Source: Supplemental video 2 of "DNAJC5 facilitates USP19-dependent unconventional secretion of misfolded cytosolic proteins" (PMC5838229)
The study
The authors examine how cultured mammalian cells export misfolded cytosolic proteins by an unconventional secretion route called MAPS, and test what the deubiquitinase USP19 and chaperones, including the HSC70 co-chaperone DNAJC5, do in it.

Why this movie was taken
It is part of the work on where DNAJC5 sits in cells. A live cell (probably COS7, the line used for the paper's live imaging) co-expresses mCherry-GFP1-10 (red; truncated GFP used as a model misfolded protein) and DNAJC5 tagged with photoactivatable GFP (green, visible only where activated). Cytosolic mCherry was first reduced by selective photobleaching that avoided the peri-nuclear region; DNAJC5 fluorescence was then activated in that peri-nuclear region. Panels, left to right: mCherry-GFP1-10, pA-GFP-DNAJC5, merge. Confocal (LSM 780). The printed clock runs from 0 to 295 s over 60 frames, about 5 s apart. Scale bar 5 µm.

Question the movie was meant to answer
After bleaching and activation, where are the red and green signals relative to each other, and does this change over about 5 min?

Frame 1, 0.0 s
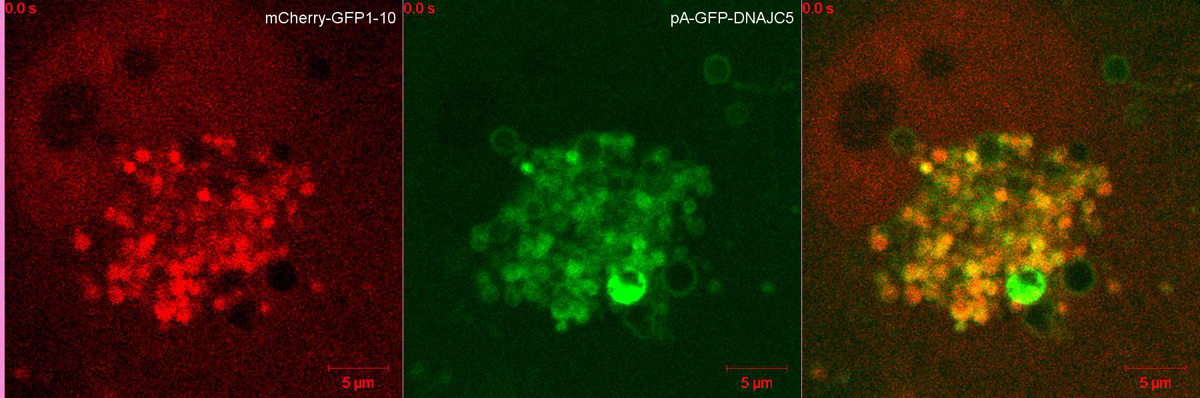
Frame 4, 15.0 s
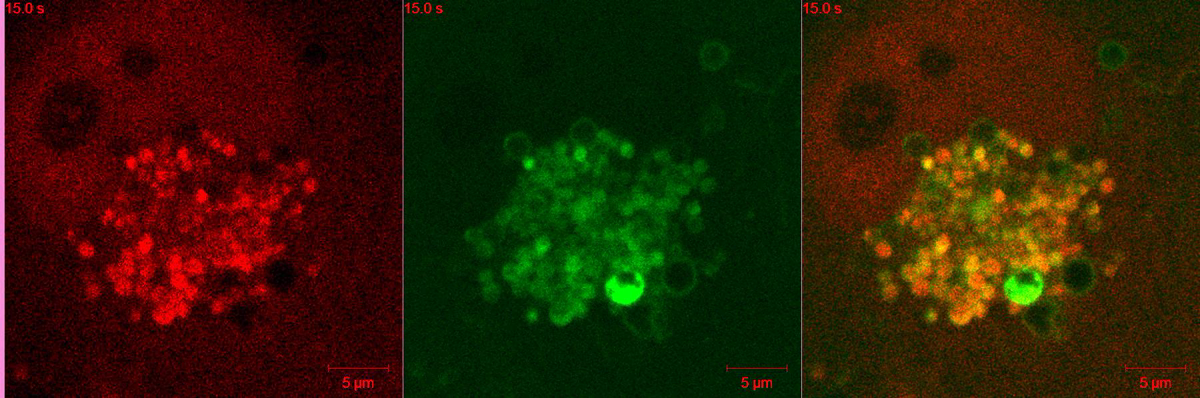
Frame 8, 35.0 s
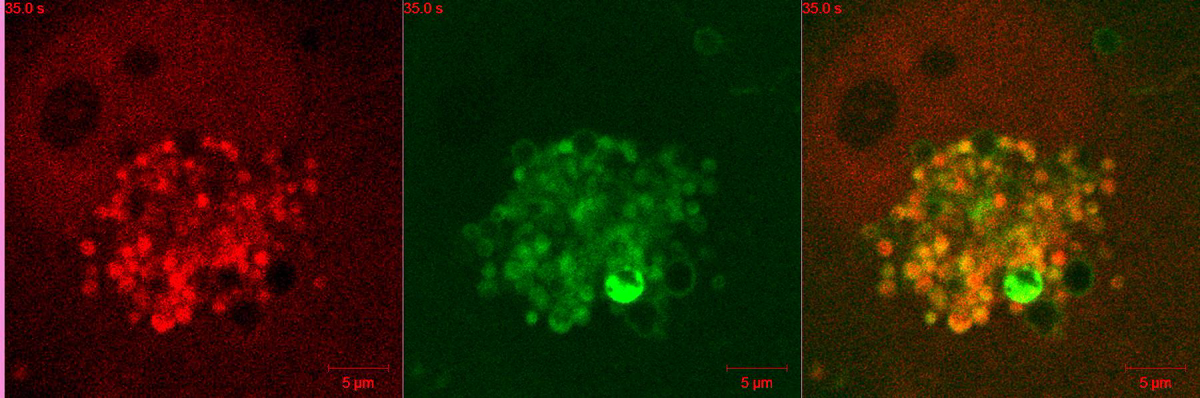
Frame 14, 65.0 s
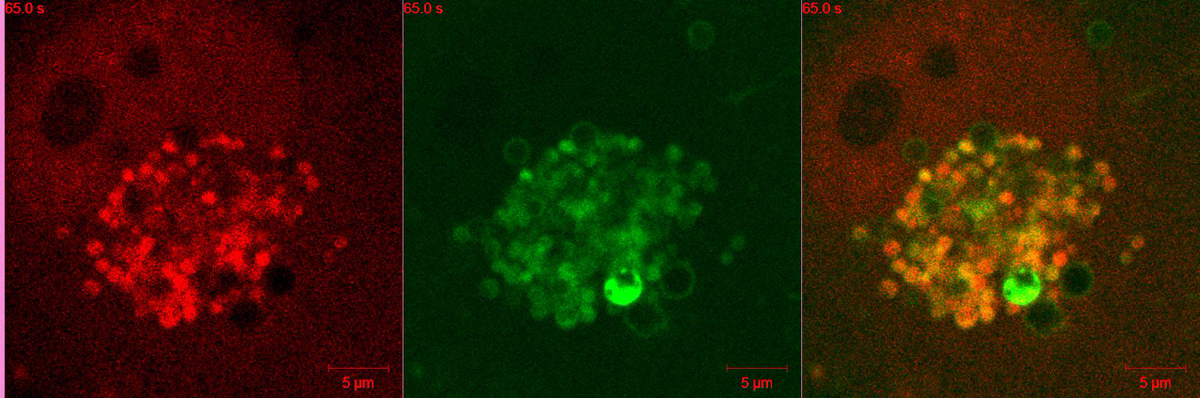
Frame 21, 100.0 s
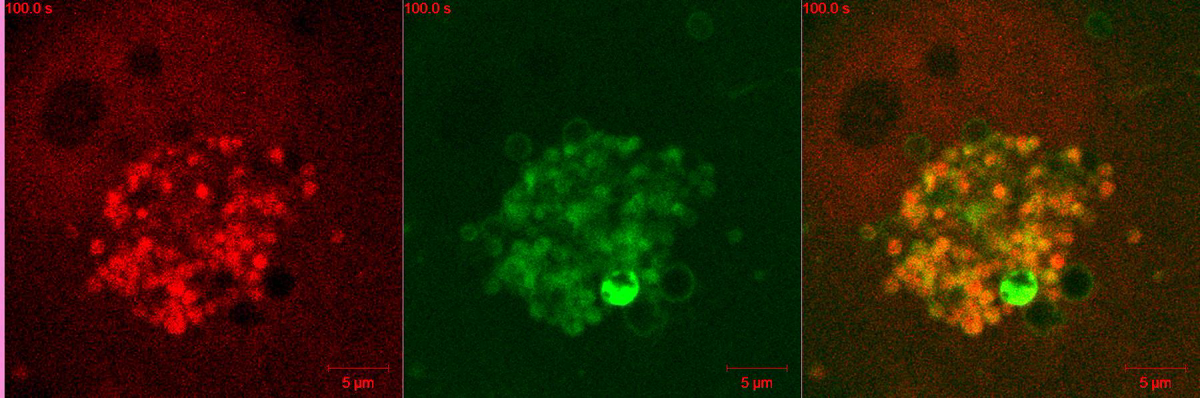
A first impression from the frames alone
One endosome-sized body is packed with DNAJC5, is poor in cargo, and has dark inclusions that change shape. Seen: this body is far brighter for DNAJC5 than anything else and holds little mCherry. Its dark inclusions move and reshape over the movie (a cap at first, later in other positions). It stays flanked by the two rimmed vacuoles throughout. Established: DNAJC5 can enter endolysosomes by microautophagy in other work. Inference: DNAJC5 membranes may be accumulating inside without cargo, which would mean chaperone and client are sorted apart. The changing inclusions suggest a fluid interior or a rotating body rather than a solid aggregate. An overexpression whorl is a real alternative. GFP fluorescence this strong also suggests that the interior is not very acidic.

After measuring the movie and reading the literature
A DNAJC5-packed vacuole turns; its contents hold shape
In one cell, one 3-micrometre compartment packed with the chaperone DNAJC5 shows less of the misfolded test protein than its neighbours, and its dark pockets move mainly because its pattern turns about 30 degrees in five minutes rather than because they flow.

What cannot be tested comes first. No membrane, pH, EM, FRAP or pre-activation image of this body exists, and its green signal is clipped. Identity and mechanism are inferred. All claims rest on one body in one cell.

Seen: a 3.1-3.3 um round body stays beside two rimmed vacuoles. About 61% of its bright pixels are at the ceiling, so "brightest" is safe but "how much brighter" is not.

"Holds little mCherry" is right relative to its neighbours. The dense phase reads 67-80, cluster vesicles about 142, bleached cytosol about 51 and clear vacuoles 5-16. A test for bleed-through went against any cargo figure: red rises with green inside the body, predicting 63-66 of the 73-82 units seen at full green. Its cargo may be almost nil or about half of normal. The large pocket is darker in red than cytosol, as vacuolar fluid would be.

"Inclusions change shape" needs revision. Two separate pockets shift the same way, by 28 and 34 degrees. Turning the early image by about 30 degrees raises its match with late frames from 0.75 to 0.97, and the method recovers known rotations. The neighbouring vacuole, the nucleolus and the cluster do not turn that way. The pocket keeps an aspect ratio of 1.6-1.8. Against pure rotation, the turn is unsteady with a brief reversal, the pocket's area grows by about a quarter, and a residual above noise remains. Tilt, focus change or modest reshaping therefore contributes. A flowing interior is not needed, though a fluid turning as a whole is not excluded.

Best explanation, about 60%: an enlarged endolysosome filled with DNAJC5-bearing material. Two measured DNAJC5-filled bodies in movie 1 carry Rab9, although they are smaller and show no pockets. Fig. 6c shows one large Rab9/DNAJC5 body. Other papers place DNAJC5 inside endolysosomes. A whorl or a storage body remains possible.

The source paper already reports the client-poor, DNAJC5-rich lysosomal compartment, marks it in Fig. 6e and says video 2 agrees. Luminal DNAJC5 in enlarged endosomes was published later in PMC9876576. Only the packed, turning interior is left as new, in one object. It does not show that chaperone and client are sorted apart, or that the lumen is not acidic. I rate it a new case of a known kind, of low interest.

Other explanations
1. Overexpression whorl or cytosolic membrane-protein aggregate (about 20%). For: tagged, transfected protein, extreme brightness. Against: round outline, thin rim over a pocket darker in red than cytosol. Test needed: EM; cannot be run.

2. Autofluorescent lipofuscin-like body (about 10%). For: the lab later described one or two large spherical autofluorescent bodies per affected cell, with DNAJC5/Rab9 membranes around them. Against: under 0.5% of WT cells had them, and there DNAJC5 surrounds the material. Test needed: a frame before activation; not in the file.

Identity estimates are separate from the motion estimates below.

3. Flowing liquid interior, the first reader's idea (about 12% as the main cause of motion). For: residual after rotation, pocket area change, different bands. Against: pockets shift together, r 0.97 after rotation, aspect ratio 1.6-1.8 throughout. A fluid that turns as a whole is not excluded. Test needed: FRAP; cannot be run.

4. Focus or tilt only (about 8%). For: late third inclusion, larger pocket. Against: does not predict matching angular shifts.

5. "Strong GFP means a lumen that is not very acidic": cannot tell; the display is clipped and no pH sensor was used.

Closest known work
Nearest: PMC9876576 (opened, passages): live U2OS cells, enlarged Rab5-Q79L endosomes hold diffuse or punctate luminal DNAJC5, and alpha-synuclein enters those that contain it. Same: DNAJC5 inside micrometre endosomes. Differs: forced enlargement; no packed mass with pockets or turning in the passages read; the client goes in with DNAJC5.
PMC5838229 (source, opened in part): same chaperone-rich, client-poor lysosomal compartment in fixed cells; no interior or motion.
PMC9809949 (opened, passages): DNAJC5 enters acidic endolysosomes by microautophagy; large autofluorescent bodies wrapped by DNAJC5/Rab9 membranes.
PMC11870535 (opened, passages): WT and mutant DNAJC5 are microautophagy substrates.
PMC9127312 (opened, passages): review.
PMC6897512 (abstract only): mutant CSPalpha at prelysosomal structures, abnormal membranes.
Left as new: only the packed interior with clear pockets that turns, in one body.

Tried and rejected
Thresholding at 110 merged the body with the cluster; replaced by disk tracking and circle fits. First script failed on a missing module. "Cargo clearly present in the body" rejected after the red-green regression. "Red channel as independent proof of rotation" dropped for the same reason. "Rab9-poor bright bodies in movie 1" rejected. Whole-field rotation rejected: vacuole, nucleolus and cluster do not turn with it. Mixing inside the dense phase untestable because of saturation. Searches found no direct match for turning lysosomal contents or DNAJC5 whorls.

